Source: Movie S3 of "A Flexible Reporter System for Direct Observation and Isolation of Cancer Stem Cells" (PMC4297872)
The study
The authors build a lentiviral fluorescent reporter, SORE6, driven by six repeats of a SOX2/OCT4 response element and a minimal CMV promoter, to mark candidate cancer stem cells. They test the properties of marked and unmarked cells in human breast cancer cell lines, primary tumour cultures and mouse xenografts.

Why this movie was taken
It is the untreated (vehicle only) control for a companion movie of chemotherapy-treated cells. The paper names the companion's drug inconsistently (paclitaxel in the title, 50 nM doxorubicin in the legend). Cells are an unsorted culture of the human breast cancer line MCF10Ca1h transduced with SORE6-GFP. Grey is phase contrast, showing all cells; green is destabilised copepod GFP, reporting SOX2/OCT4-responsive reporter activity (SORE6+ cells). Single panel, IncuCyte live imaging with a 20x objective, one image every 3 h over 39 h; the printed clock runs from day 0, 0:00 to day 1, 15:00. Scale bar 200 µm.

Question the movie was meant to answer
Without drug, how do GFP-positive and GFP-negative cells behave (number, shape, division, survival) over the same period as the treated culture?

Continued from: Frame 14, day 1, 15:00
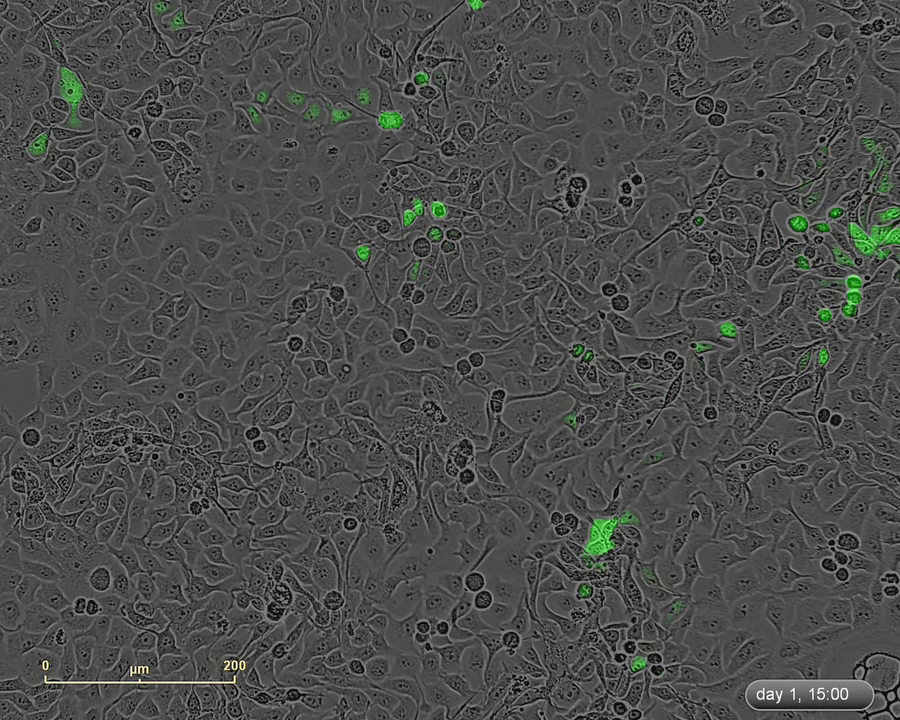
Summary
MCF10Ca1h cells migrate, spread and divide as a loosely cohesive epithelial sheet. In each cell, SORE6 reports SOX2/OCT4-responsive drive as a balance between copGFP synthesis and rapid breakdown. At 0:00 the cells form islands covering about half the field, with patchy, minority GFP expression. By 15:00 on day 0 the islands have largely merged, and several rounded or paired cells in the reporter-rich region are brightly positive. By day 1, 0:00 the sheet is nearing confluence, with many positive cells elongated or scattered. At day 1, 3:00 four positive neighbours round together and total reporter signal peaks. By 9:00 both populations are in a broad burst of division, including two positive pairs in the upper island, which become four spread, mostly dimmer positive cells by 12:00. Rounded cells stay common to the end, but reporter signal falls by more than half between day 1, 3:00 and 15:00, leaving a scattered, smaller minority with some very bright groups. Changing synthesis and turnover, sharing between daughters, cell thickness and migration probably all shape the signal; visible death stays limited.

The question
The movie answers this partly. Without drug, both states divide and mostly survive: positive doublets and rounded negative cells are visible at day 0, 15:00 and especially day 1, 9:00. Both include spread, elongated and rounded cells, so no shape is unique to either. Total cell number rises about 2.5-fold or more. Positive cells are most numerous around day 1, 3:00, but fall below their starting number by 15:00, and their share drops from very roughly one in five to one in twenty. Because cells cross the field's edges and dim cells pass below detection, this need not mean that positive cells divide less or die more. Three-hour sampling and one field prevent reliable comparison of rates. In the drug-treated companion, by contrast, the culture breaks up into small dark bodies and its coverage shrinks, which never happens here.

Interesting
Giant, granular, GFP-negative cells later round, and some lie where multi-lobed or multiple bodies appear (day 1, 9:00 to 15:00). Polyploid cells may be attempting bipolar or multipolar division. Confidence is low to moderate, because fragmentation or overlap could look similar. H2B and tubulin reporters imaged every 5 minutes would distinguish these.

Neighbouring cells round in clusters, with or without GFP (day 1, 3:00 and 6:00). Sisters may keep similar cycle timing, or neighbours may share cues. I am fairly confident of the clustering, less of its cause. Lineage barcoding with FUCCI imaging, tested against shuffled positions, would separate kinship from proximity.

Reporter signal falls as the full sheet keeps dividing, most steeply between day 1, 9:00 and 12:00, although a few cells stay intense. Division may dilute copGFP faster than it is remade, crowding could lower SORE6 drive, or positive cells may simply leave the field. I am confident of the fall, not of its cause. Tracking cells with a constitutive nuclear marker at several plating densities, with a minimal-promoter control, would separate these.

